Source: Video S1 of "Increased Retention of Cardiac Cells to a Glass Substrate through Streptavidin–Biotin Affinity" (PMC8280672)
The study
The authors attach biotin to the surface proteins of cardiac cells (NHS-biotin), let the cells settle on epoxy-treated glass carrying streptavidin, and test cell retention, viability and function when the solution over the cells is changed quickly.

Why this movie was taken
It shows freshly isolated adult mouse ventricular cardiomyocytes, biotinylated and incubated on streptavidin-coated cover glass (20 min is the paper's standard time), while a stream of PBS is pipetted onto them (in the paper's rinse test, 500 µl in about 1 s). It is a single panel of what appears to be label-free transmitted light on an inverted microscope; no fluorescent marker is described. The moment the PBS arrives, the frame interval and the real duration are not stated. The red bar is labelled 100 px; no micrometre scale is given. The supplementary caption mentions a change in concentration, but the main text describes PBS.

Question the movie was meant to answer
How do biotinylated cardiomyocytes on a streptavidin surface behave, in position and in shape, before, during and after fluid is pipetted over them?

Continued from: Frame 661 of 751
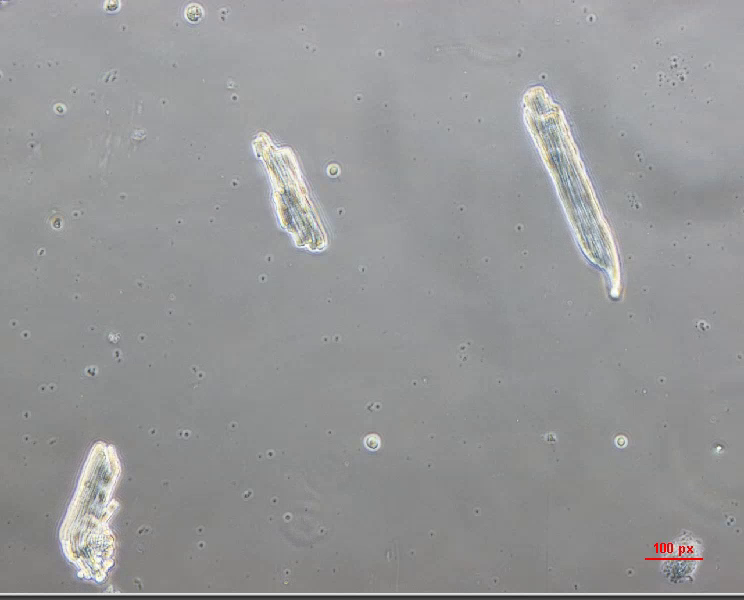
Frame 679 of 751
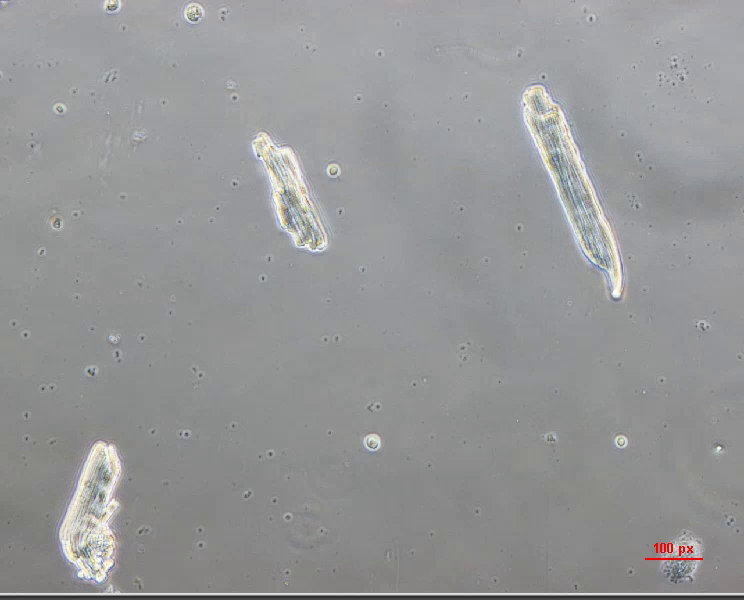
The myocytes are close to rest again, with the longest one apparently finishing a slow relaxation. Its tail reaches very slightly further, and its stepped end continues to edge back outward but is still a little short of its original place. The cell gains only about one percent in length, near the limit of what can be read here, but the change is kept. Outward movement at both ends fits myofibrils relaxing as calcium is pumped back into the sarcoplasmic reticulum, with elastic titin and the cytoskeleton restoring length. Slow settling of weakly tethered ends could look much the same on its own, but is less likely straight after a contraction that crossed the cell.

The injured myocyte keeps the length it regained, without a second shortening, which supports a reversible contraction over the onset of hypercontracture. The middle myocyte, the granular oval cell and the neighbouring small bodies hold still, so there is no sign of strong flow, and this stretch does not test the tethers.

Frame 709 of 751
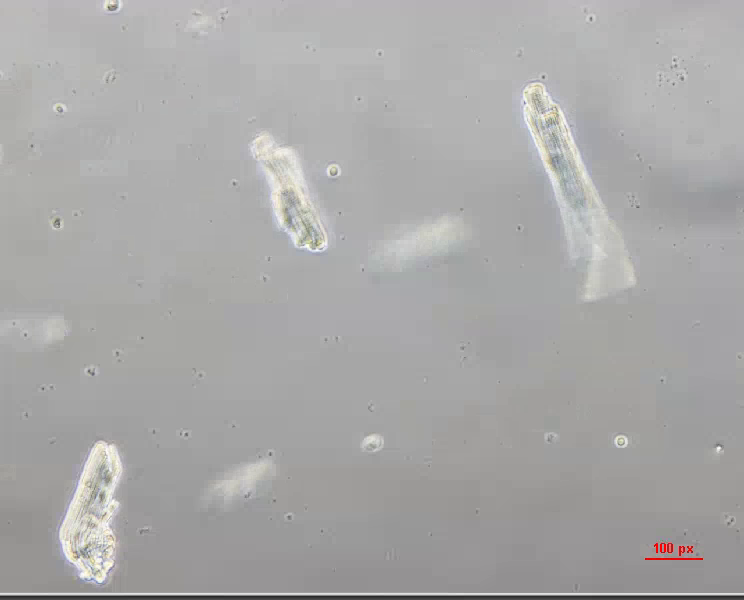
A second, probably stronger, PBS stream has now reached the myocytes, and the longest one again holds by its stepped half while its tail half swings free. Abruptly after a quiet start, the far half blurs and fans into a pale wedge, probably successive positions of one swinging end blended together; the wedge then narrows, perhaps as drag eases. The same half yields twice, so bonds formed there during the rest, if any, were too few or too weak to hold it, while those under the stepped half held both times.

The middle myocyte stays anchored at its sharp lower end as its upper end blurs, probably lifted. The injured cell blurs briefly, then recovers its outline and striations. None is shortening into hypercontracture.

The granular oval cell, retained earlier, has gone without local glare to hide it, so it was probably swept away. Several small bodies have also vanished, and blurred bodies, probably suspended debris or cells, cross the field, supporting real flow near the glass.

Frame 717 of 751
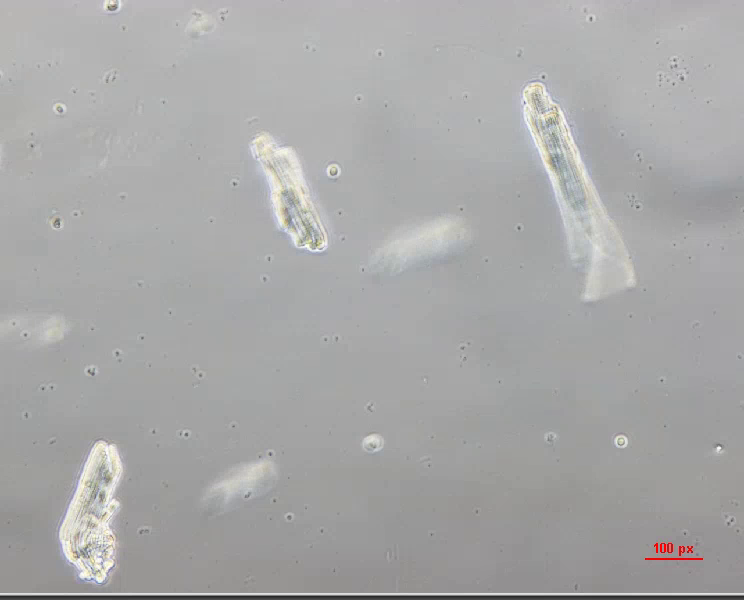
The longest myocyte is still held by its stepped half with its tail half off the glass, but this stretch cannot show whether that half is moving. The video appears to hold one camera picture throughout, filling in detail, so the unchanged pose is no sign that the fluid has stopped. As edges sharpen, the flared half resolves into two bright limits joined by a pale sheet. That fits one end sweeping through an arc while the camera gathered light, and is hard to reconcile with a cell that has split or splayed.

The middle myocyte holds its position and length as striations reappear in its upper half. Much of this is probably recovered video detail, and that end still looks soft, so it may remain slightly raised. The injured cell keeps its regained length, with no sign of hypercontracture.

The blurred bodies that entered the field likewise seem fixed only because the picture is held. Their elongated forms may be partly motion streaks, and they are probably myocytes or other material above the focal plane, dislodged elsewhere and carried in.

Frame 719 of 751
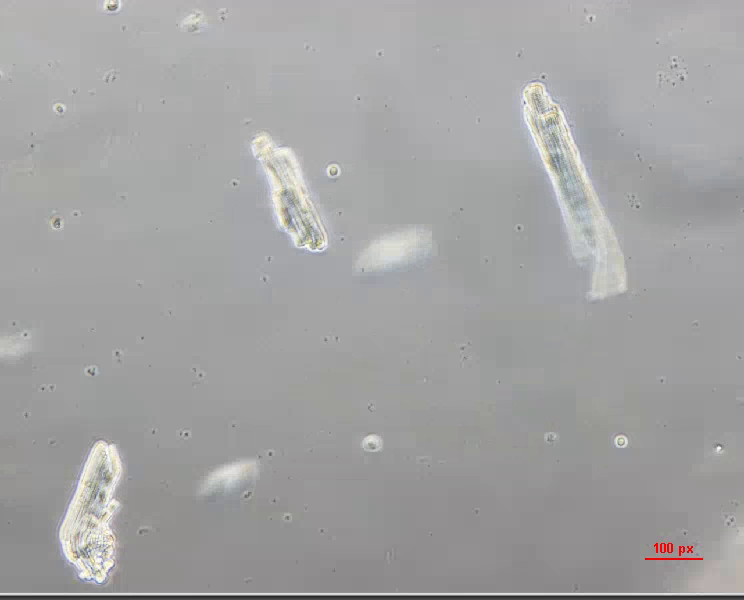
The fluid is still moving over the myocytes. All three blurred bodies shift together toward the injured cell's side, by unequal amounts, as expected if they are suspended at different heights where flow is faster farther from the glass. Their outlines and the background refresh in the same step as the video takes up a new camera picture, so their speed cannot be read from this jump.

The longest myocyte's tail half still appears as a pale fan with a blunt, blurred end, but the fan is now clearly narrower, by about a third at its tip. A shrinking arc is what one swinging end would leave as drag eases and the stiff cell damps toward its resting line, and it favours that reading over a splayed or torn end. That half remains off the glass, trailing from the stepped half, whose tethers still hold. The middle and injured myocytes keep their position, length and striations, with no hypercontracture, while suspended bodies drift past.

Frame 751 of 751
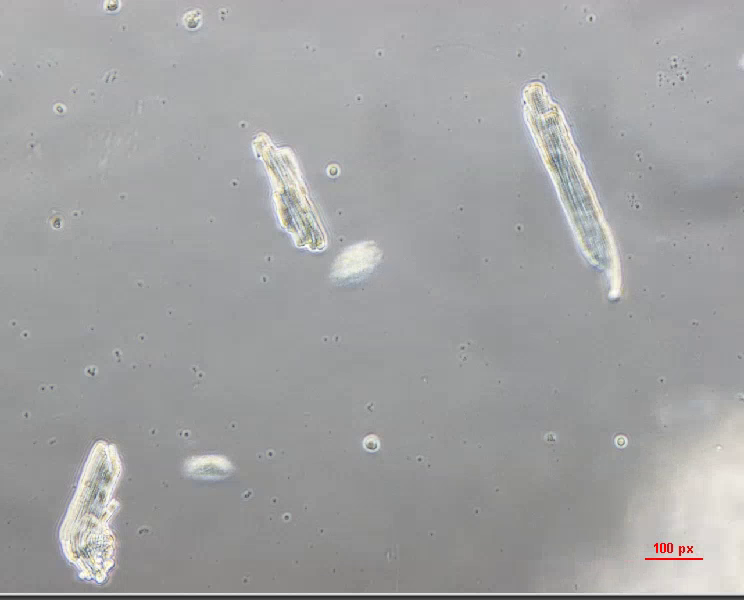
The longest myocyte recovers a second time as drag eases: its raised tail half comes back toward the focal plane, and the pale fan narrows stepwise into the familiar curved process with a bright tip. Striations sharpen up to its blunt shoulder, and overall length is close to its earlier resting length, so the flow bent this half without visible tearing or contracture. The far half is still a little soft, so its return to the glass may not be complete. Elastic recoil and settling probably both contribute, and re-tethering remains unproven.

The middle myocyte's upper end sharpens, and the injured cell keeps its length and striations. The two remaining suspended bodies drift slowly toward the injured cell's side while turning and gaining detail, as expected of dislodged myocytes sinking in slackening fluid.

All three myocytes thus kept their place and rod shape through both disturbances, with patchy attachment in the longest. Without untreated cells for comparison, streptavidin–biotin tethering is the likely cause, but is not isolated here.

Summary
Adult ventricular myocytes lie on streptavidin glass through which biotin on their surface proteins should tether them, while relaxed myofibrils keep them rod-shaped. Real times are unknown, so I give frame numbers. The cells stayed still until about frame 83. From about frame 85 a disturbance, probably PBS, lifted the longest cell's tail half while its stepped half held; the tail half was back in focus and shape between frames 125 and 219. The granular oval cell was shifted by about its own length but stayed in the field. Rest followed, with an apparent recording gap at frame 473. A contraction then travelled along the longest cell, from its tail end (shortened by frame 473) to its stepped end (about frame 630), and it had largely relaxed by frame 679. The injured cell shortened by about a sixth around frames 547–557 and had largely re-lengthened by frame 621. A second, probably stronger stream from about frame 691 lifted the same tail half and apparently removed the oval cell. By frame 751 the three rods had recovered their form in place, as other bodies drifted past.

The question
The movie answers this partly. Before flow (frames 1–83), the three elongated myocytes were still. During both disturbances (about 85–121 and 691–735) each kept its place; the longest bent and swung at its tail half, and the upper ends of the others blurred, perhaps lifting. Afterwards (125–305 and 751) they regained outline and striations, with no hypercontracture; the longest ended within a few percent of its starting length. The clear shape changes by contraction came in two of the three rods between the streams and were reversible. Retention was not universal, since the oval cell shifted and was later lost, as were some small bodies. Flow times and forces are inferred, and glare, compression and repeated pictures hide detail at the key moments. Without untreated cells, the movie cannot show that streptavidin–biotin caused retention.

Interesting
A band of shortening and thickening crossed the longest cell from tail to stepped end (frames 473–630) during apparent quiet, and the injured cell shortened and re-lengthened meanwhile. I am confident of both contractions; a calcium wave in the longest is likely but unmeasured, and whether the earlier PBS stream provoked either is unknown. Calcium dye imaging, with and without ryanodine receptor block and with unrinsed cells, would test this.

The longest cell's tail half lifted twice while its stepped half held (frames 85 and 691). Tethers may be few there, perhaps because the tail curves away from the glass. I am confident of the repeat, less of the cause. Interference reflection microscopy and labelled streptavidin could map contacts before calibrated flow.

The oval cell shifted, then was lost, while rods and many small round bodies stayed. Dead or rounded myocytes may bind through less contact area, so rinsing could enrich healthy rods. One cell makes this tentative; count retention by shape and viability dye, with and without biotin.

